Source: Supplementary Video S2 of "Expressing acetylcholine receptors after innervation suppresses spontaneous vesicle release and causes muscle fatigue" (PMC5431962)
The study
The authors control when acetylcholine receptors (AChRs) are made in sofa potato (sop) zebrafish, paralysed mutants that lack AChRs at the neuromuscular junction. A transgene lets the drug RU486 switch on, in muscle, an AChR δ subunit tagged with YFP. They then examine synapse structure, synaptic currents and swimming.

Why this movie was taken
It is a time-lapse of nerve and receptors in living sop embryos given RU486 late, at about 48 hours post fertilization (hpf), rather than at about 10 hpf. Red is mCherry in neurons (HuC:mCherry line, used to show motor neurons; the matching figure also identifies lateral line axons in red). Yellow-green is the YFP-tagged AChR subunit. The embryo is anaesthetised with tricaine, embedded in agarose and imaged by confocal microscopy; single merged view. RU486 was probably given before filming began, as in the matching figure. Frame interval, exact start and end times and scale are not stated for the movie.

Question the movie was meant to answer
When and where does receptor signal appear after induction, and how is its position related to the axons?

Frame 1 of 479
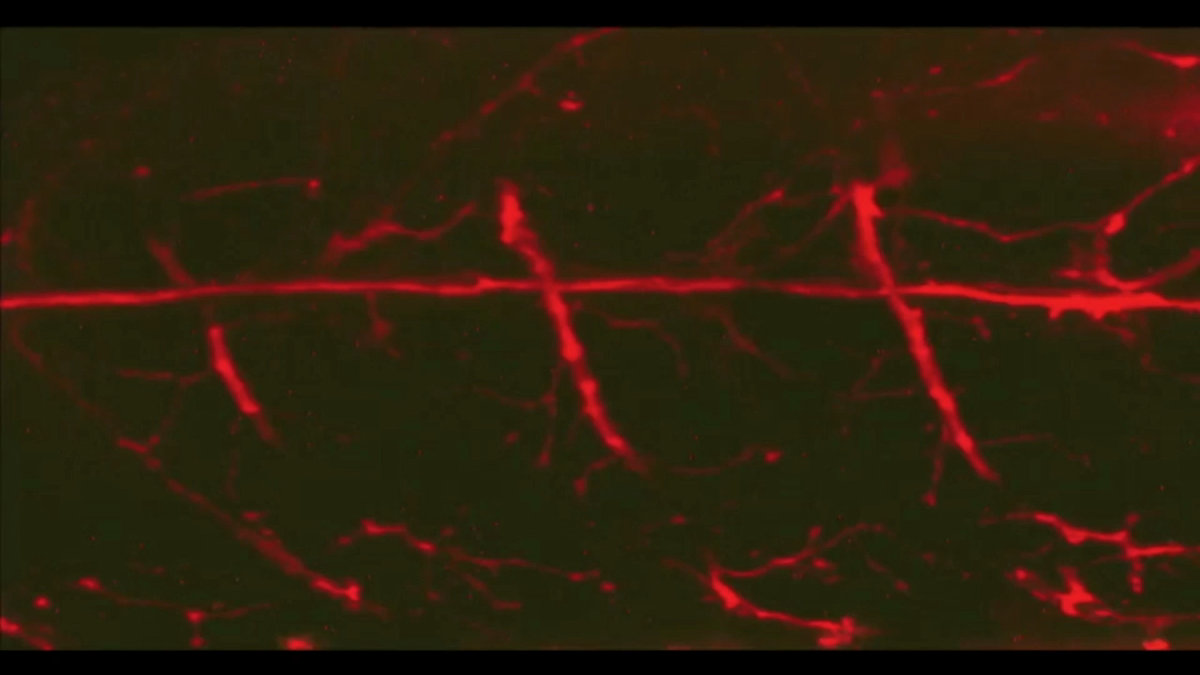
Motor axons have already wired this trunk before their muscle has any detectable receptor. Three thick segmental nerves, about one per muscle block, give off thin branches between muscle fibres that are themselves unlabelled. The long fibre bundle crossing them at right angles is probably the lateral line nerve, which is sensory and makes no synapses on muscle, so it serves as a built-in comparison. Some of the finer processes could also be sensory.

In normal muscle, acetylcholine released from motor terminals opens AChRs clustered opposite them, and the fibre depolarises and contracts. Sop muscle lacks synaptic AChRs, so the fish is paralysed even though its nerves are present. RU486 lets the muscle make δ-YFP, which should restore receptor assembly and also mark where receptors gather. Induction at about 48 hpf asks whether muscle that has developed without receptors can still place them at nerve contacts.

At this point mCherry shows trunks and branches, including a branched network along the ventral muscle, but no YFP puncta stand out beside any axon; the faint, even haze looks like background. If RU486 is already present, δ-YFP has probably not yet been made or concentrated to a visible level. Receptors are evidently not needed for this much axon growth.

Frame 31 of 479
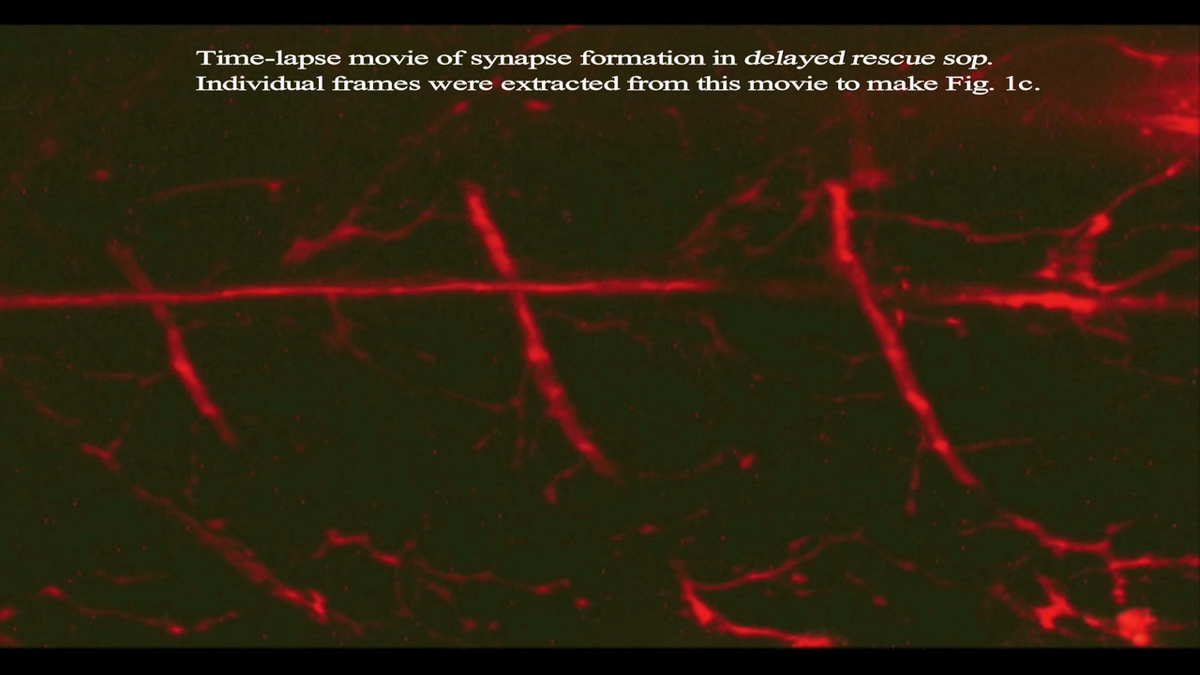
The motor innervation is holding steady while the muscle still shows no receptor. The same segmental trunks, side branches and ventral network can be matched across the interval, with no clear new branch or retraction, and no YFP puncta have appeared along any of them. Motor axons therefore keep their arbors for now on muscle without detectable receptor, although the time elapsed is unknown. If RU486 is already acting, muscle fibres are probably still transcribing the transgene, making δ-YFP, assembling it with the other subunits in the ER and maturing the fluorophore, none of which would yet give a visible cluster.

The presumed lateral line nerve loses signal abruptly over one stretch, while the leftmost segmental nerve becomes continuous where it had a gap. This is probably a change in imaging depth rather than degeneration, and it fits a superficial sensory nerve lying at a different level from the motor nerves.

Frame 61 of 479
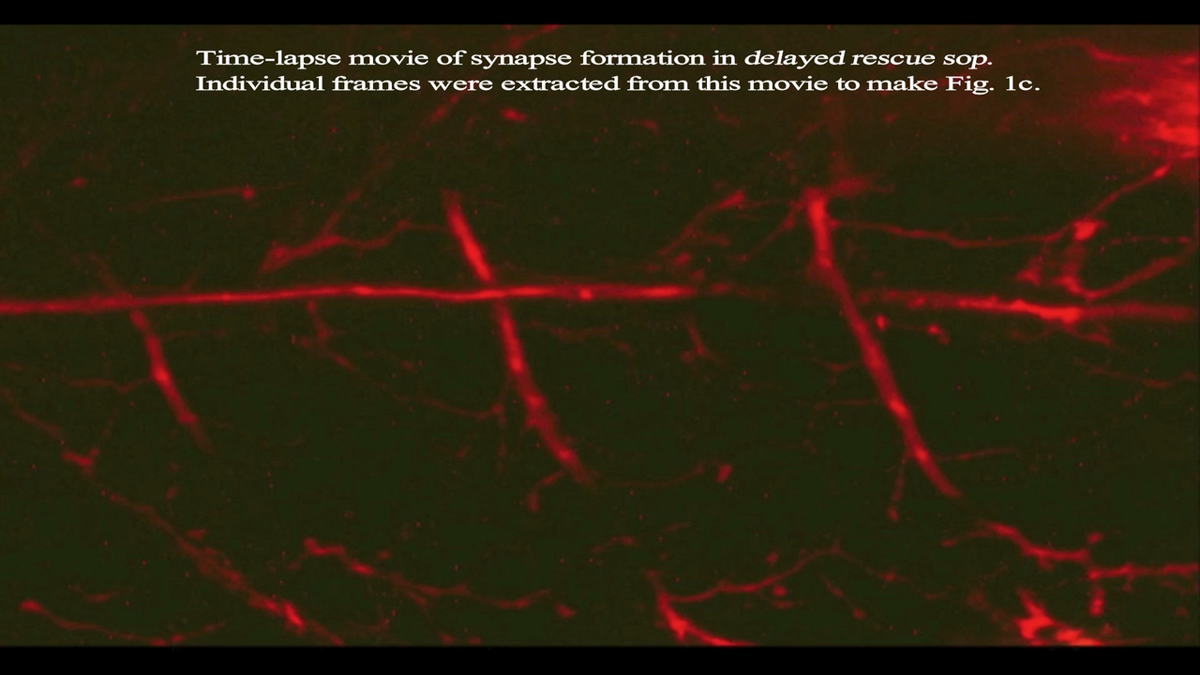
The muscle is still in its receptor-free phase: no YFP puncta have appeared beside the segmental nerves, their side branches or the ventral network. The motor axons keep essentially the same arbor, with each trunk and its main branches carried along together as the embryo shifts slightly, so no clear growth or pruning has occurred. The view advances in steps, so this stretch probably holds only about two new time points, and a lack of visible receptor over it says little about how slowly δ-YFP is made.

The presumed lateral line nerve changes most. Its bright, thick stretch near the rightmost branches becomes a slimmer streak, while the neighbouring dim segment persists. Axon material could be redistributing there, but a change in depth is as likely, because the nerve continues on both sides and shows no fragmentation. The brighter dorsal patch is probably spinal cord neurons coming into the imaged volume, rather than new mCherry expression.

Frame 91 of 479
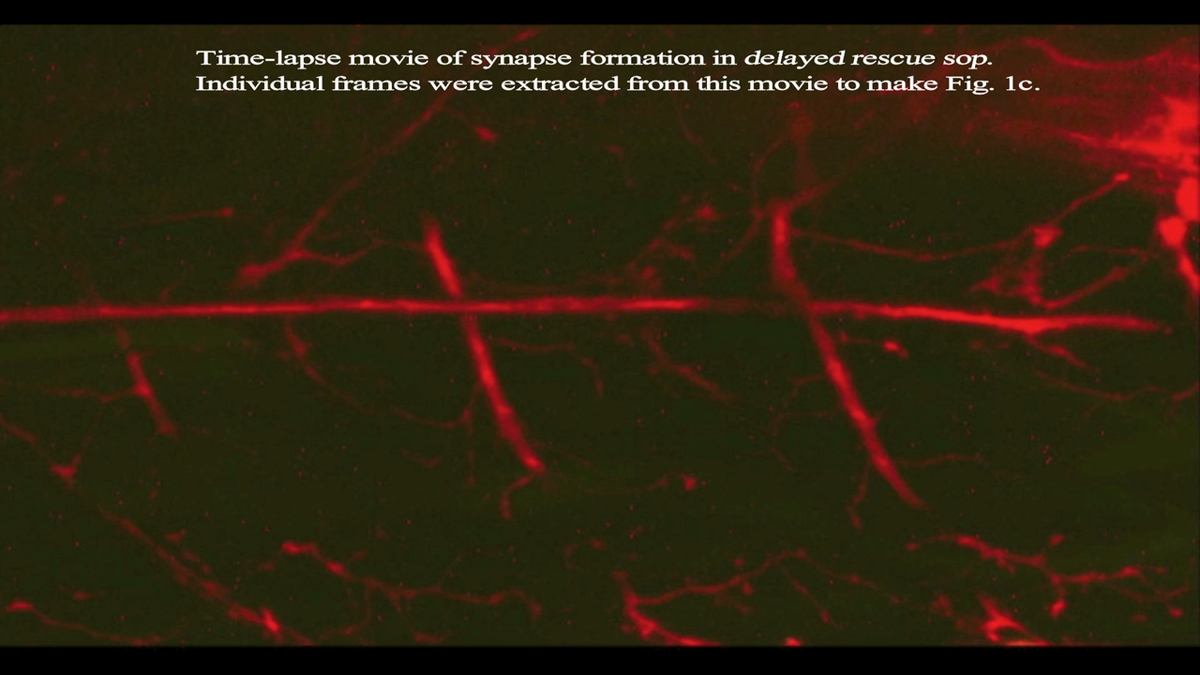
Muscle may be showing its first δ-YFP, though not yet at synapses. A very faint, elongated yellow-green haze now lies in the muscle beneath the presumed lateral line nerve and in the muscle block beyond the rightmost segmental nerve. If it persists, it probably reflects newly made subunit spread through individual fibres, in the ER or unclustered at the surface, before receptors gather at nerve contacts. It is barely above background, appears only at the latest time point, and could be autofluorescence. No YFP puncta sit beside any axon.

Motor axons keep their trunks and branches as the embryo drifts, so there is still no clear growth or pruning. The drift also brings bright, rounded neuronal structures and a descending process into view below the spinal cord, probably the next segment's sensory ganglion or nerve root. The lateral line bundle's thick spot has become a longer, smoother streak, consistent with either a depth change or material moving along it.

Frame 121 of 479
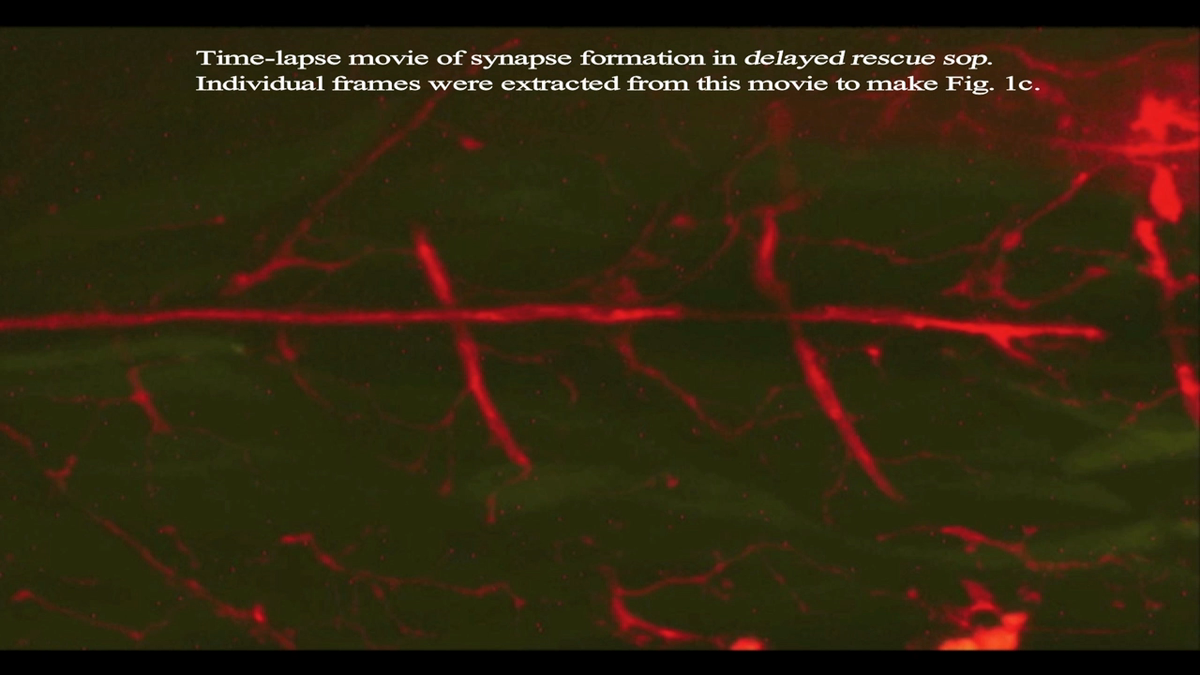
Muscle fibres now appear to be making δ-YFP, which strengthens last note's tentative reading. The haze has persisted, risen in two steps and resolved into elongated streaks along the fibres. They lie beneath the presumed lateral line nerve, around the ventral end of the middle segmental nerve, in the block beyond the rightmost one, and faintly in dorsal muscle. The signal follows fibre shape rather than axon shape, as expected if the subunit is spread through the ER or unclustered at the surface; this view cannot separate those. Some fibres are brighter than their neighbours, probably because they differ in induction timing or transgene expression, though depth contributes.

No row of puncta lines any motor axon, so production seems to run ahead of synaptic clustering. One compact spot does form, at the end of the fibre beneath the lateral line nerve, next to the muscle block boundary and a trace of mCherry. Zebrafish slow fibres normally hold receptor at their ends (PMC4408355), so this could be a first cluster, but a lone spot could also be an aggregate.

Motor arbors remain recognisable, and drift brings another segmental nerve into view. The bright ventral mass appears orange, so overlapping signal or autofluorescence is possible; it is not evidence of synaptic receptor.

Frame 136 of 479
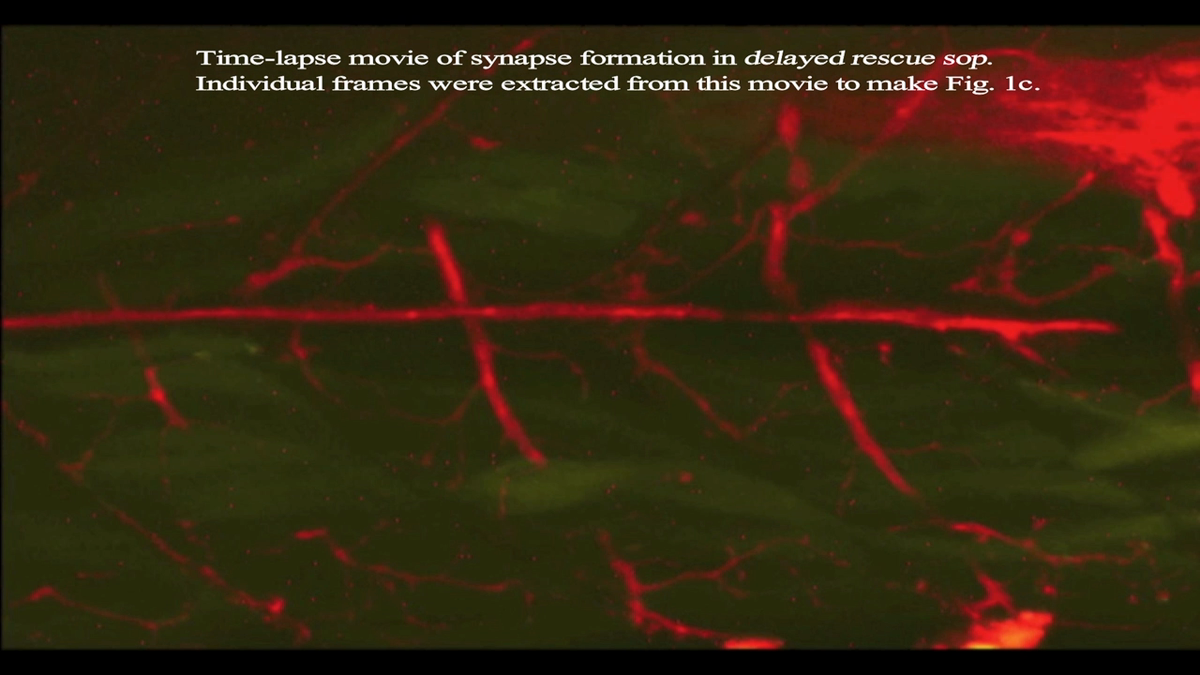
Muscle fibres are accumulating more δ-YFP, and more of them now show it. In a single step, which is probably one new time point, a group of dorsal fibres between the middle and rightmost thick trunks rises clearly above background. Fibres at the ventral end of the middle trunk and in the rightmost block also brighten. Neighbouring fibres stay dark, so expression is uneven from fibre to fibre, and the signal still spreads along fibres rather than following axons. Synthesis therefore appears to be outpacing any capture at nerve contacts.

The fibre beneath the presumed lateral line nerve now carries two compact specks. One is at its end by the muscle block boundary; the other lies at the tip of a thin side branch of the leftmost trunk. They could be early receptor clusters at a fibre end and a nerve contact, but two specks are too few to exclude aggregates.

Motor arbors shift together without clear growth or pruning. The lateral line nerve partly regains signal across its dim stretch, which favours a depth change over degeneration. The fibrous spinal cord and dorsal processes are probably coming into view for the same reason.

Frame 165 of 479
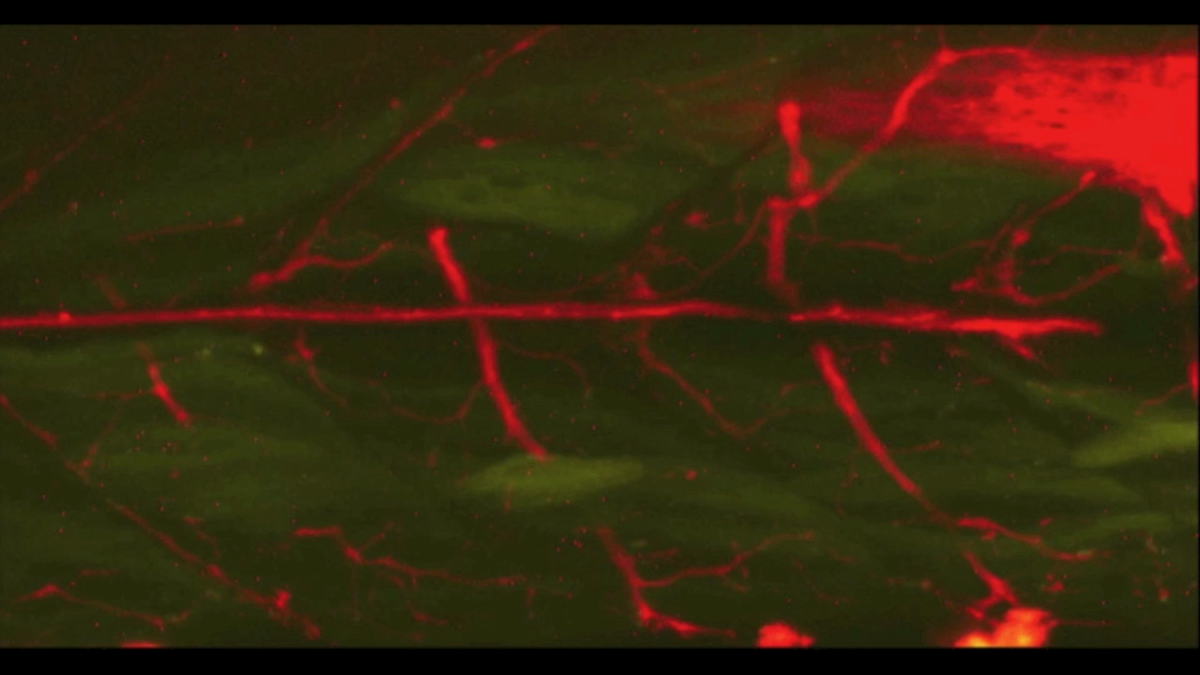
Muscle fibres keep loading with δ-YFP, and most of the subunit still fills whole fibres, but the first receptor spots now appear at nerve contacts. In one step, probably a single new time point, a few faint specks form on or beside fine ventral branches: at the tip of a branch meeting the left oblique process, and along the branch at the rightmost end of the ventral network. These axons were already there without spots. The two specks beneath the presumed lateral line nerve persist and sharpen, one at the fibre's end and one at the tip of a thin side branch. Together they suggest early clustering, though small aggregates are not excluded.

In the same step, the fibre at the ventral tip of the middle thick trunk brightens into a sharply bounded spindle, and fibres in the rightmost block and the dorsal group also gain signal. The dorsal group looks mottled, with small dark gaps. These are probably nuclei or other spaces excluding the subunit, which would favour a largely intracellular pool, such as ER, over purely surface receptor.

Motor arbors stay in place. Brighter spinal cord and a sharper dorsal process probably reflect a depth shift, not neuronal growth.

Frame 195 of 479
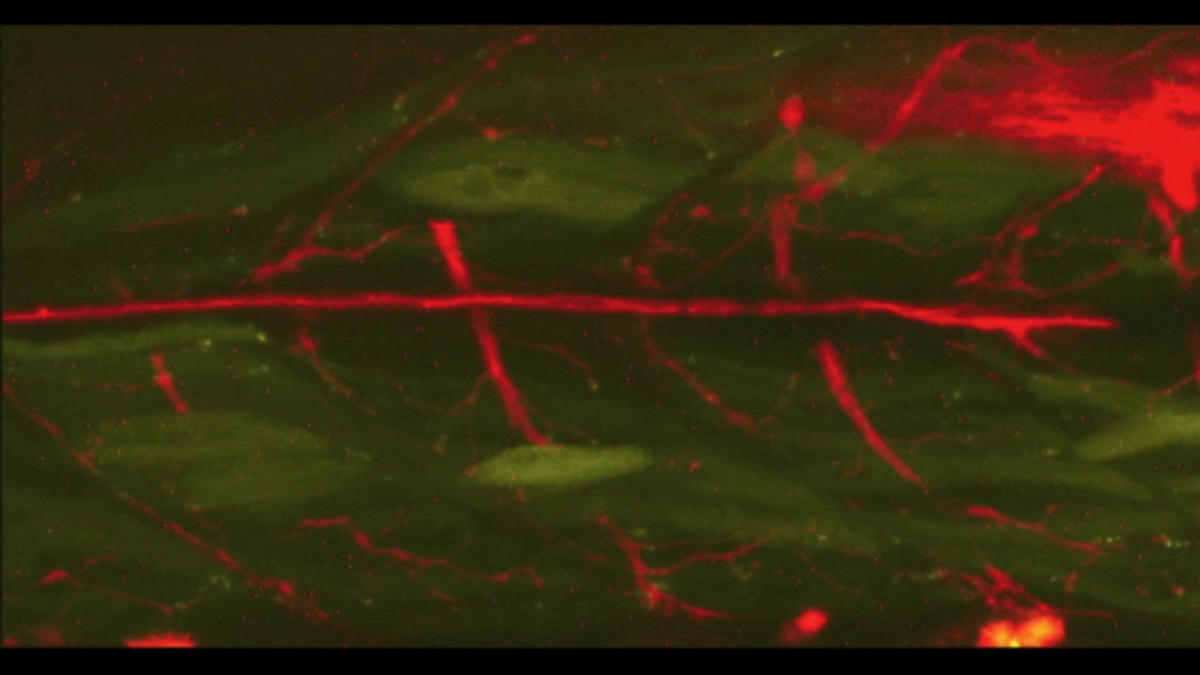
Muscle is now gathering δ-YFP into many puncta, many of them at probable nerve contacts. Over two steps the handful of specks becomes about 30 detectable spots in dorsal and ventral muscle, and the first specks on ventral branches become bright strings. Several spots form on swellings or tips of axons that were already in place, including the end of a thin dorsal axon and sites along the oblique dorsal and ventral processes at left. Roughly two-thirds lie on or very near axons seen beforehand, well above what the same pattern gives when displaced. Others have no visible axon, so they could be receptor beside dim or out-of-plane branches, aneural clusters or intracellular aggregates. The thick trunks and presumed lateral line nerve lack matching rows, so the pattern favours finer contacts over axons in general. In normal muscle, nerve-derived agrin acting through MuSK and rapsyn traps receptor; that is probably at work here.

Synthesis continues in parallel: the ventral spindle, dorsal group and fibre beneath the lateral line brighten, and sharper rounded dark gaps strengthen the case for nuclei. The lateral line's dim gap closes, confirming intact axons but also showing a depth change, which may have revealed some puncta. Motor arbors show no clear growth.

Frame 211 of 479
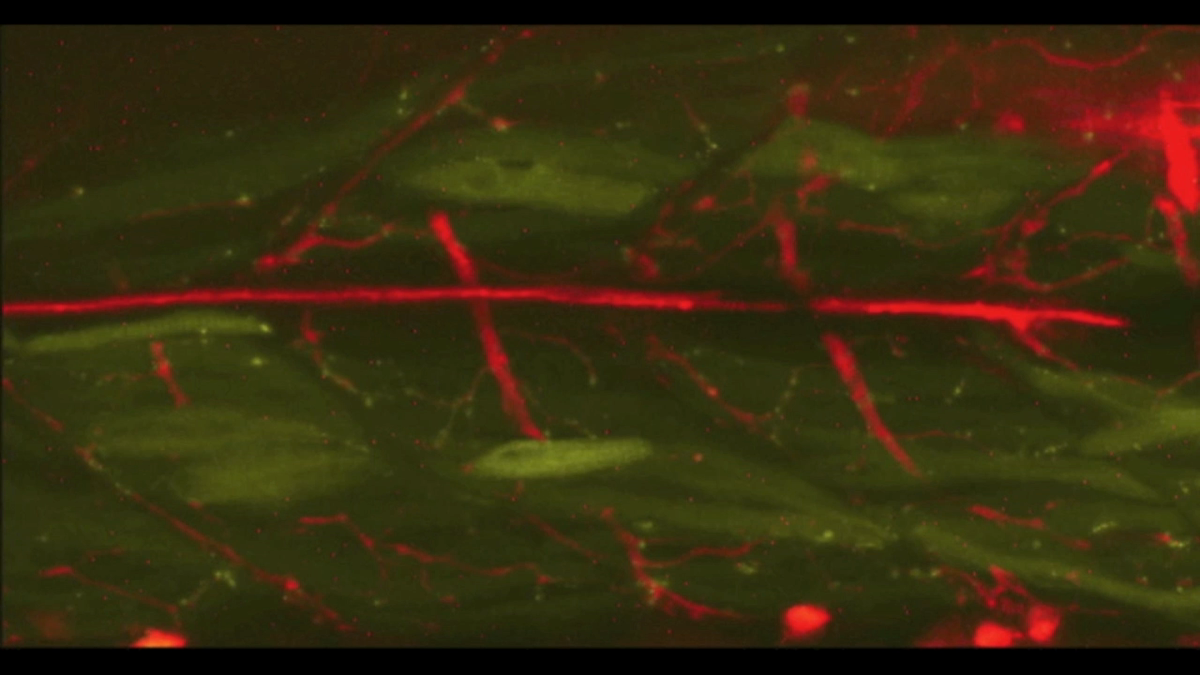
Muscle is now placing more receptor at contacts with fine motor branches, which strengthens the synaptic reading of the puncta. Detectable δ-YFP spots rise in two steps from about 30 to nearly 80, along thin branches flanking the middle thick trunk, on the small oblique branch to its left, on the swelling of a side branch of the left dorsal process, and on parts of the ventral network. Several of these branches were already visible with few or no spots, so here the axon was in place before detectable receptor. Nearly all earlier spots stay where they were. The thick trunks and presumed lateral line nerve still lack matching rows, as expected if terminals, rather than any axon surface, organise receptor. Some spots still have no visible axon.

Synthesis continues: the fibre beneath the lateral line nerve keeps brightening, and a long ventral fibre at right stands out. Clusters therefore form while a large diffuse pool remains, probably mostly in the ER. The reopened lateral line gap and dimmer spinal cord show another depth shift, which may contribute to these gains. Motor arbors show no clear growth or pruning.

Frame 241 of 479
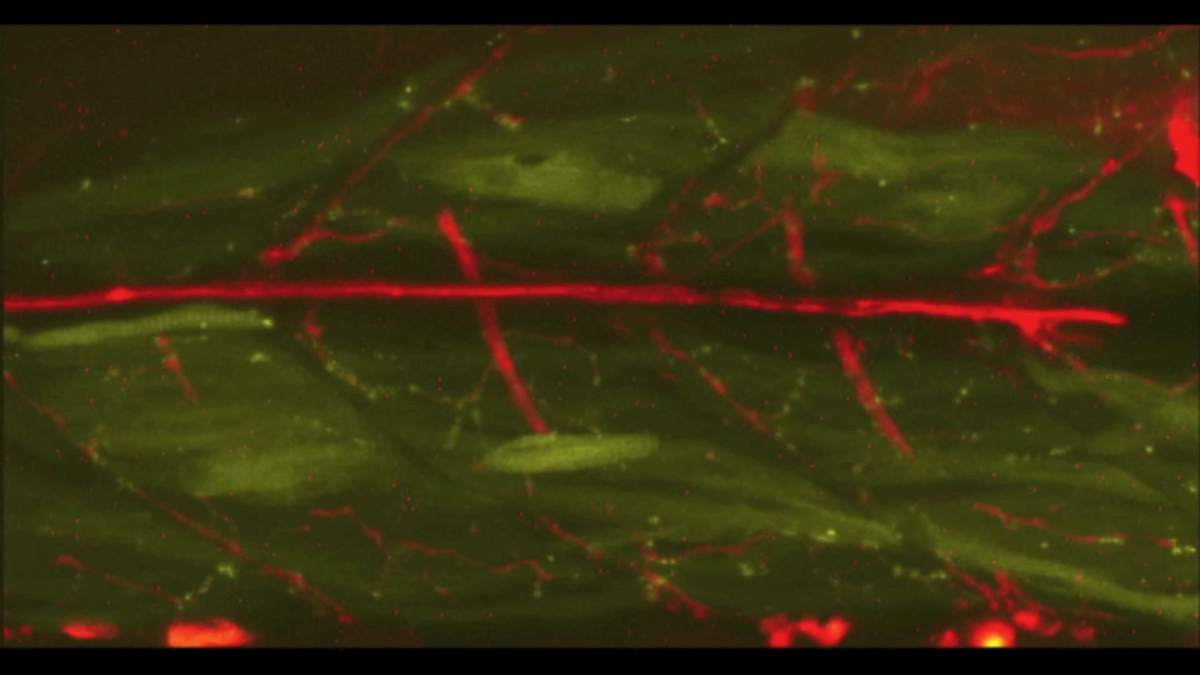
Muscle is adding receptor to the same fine-branch contacts instead of starting a new pattern. δ-YFP puncta are denser and sharper along the oblique branches flanking the middle thick trunk, on the small oblique branch to its left, and in the ventral network, where one previously mostly bare branch is now dotted. The gain comes in two steps and takes detectable spots from about 80 to 130. About nine in ten earlier spots keep their place, as expected of anchored clusters rather than roaming vesicles. Fibres that began receptor production late thus still seem able to use existing axons as a template, probably through MuSK and rapsyn.

The diffuse pool is still growing too. The dorsal group brightens, the ventral spindle rises slightly, and a fainter haze covers more ventral muscle, while the region outside the muscle barely changes. Export to clusters has therefore not caught up with synthesis, although depth shifts may add to the rise.

The presumed lateral line nerve, again continuous, still lacks a matching row of puncta. The main motor branches stay recognisable, but some ventral axons and the leftmost trunk are fainter. The two-channel ventral spot is probably autofluorescence or overlapping bright signal.

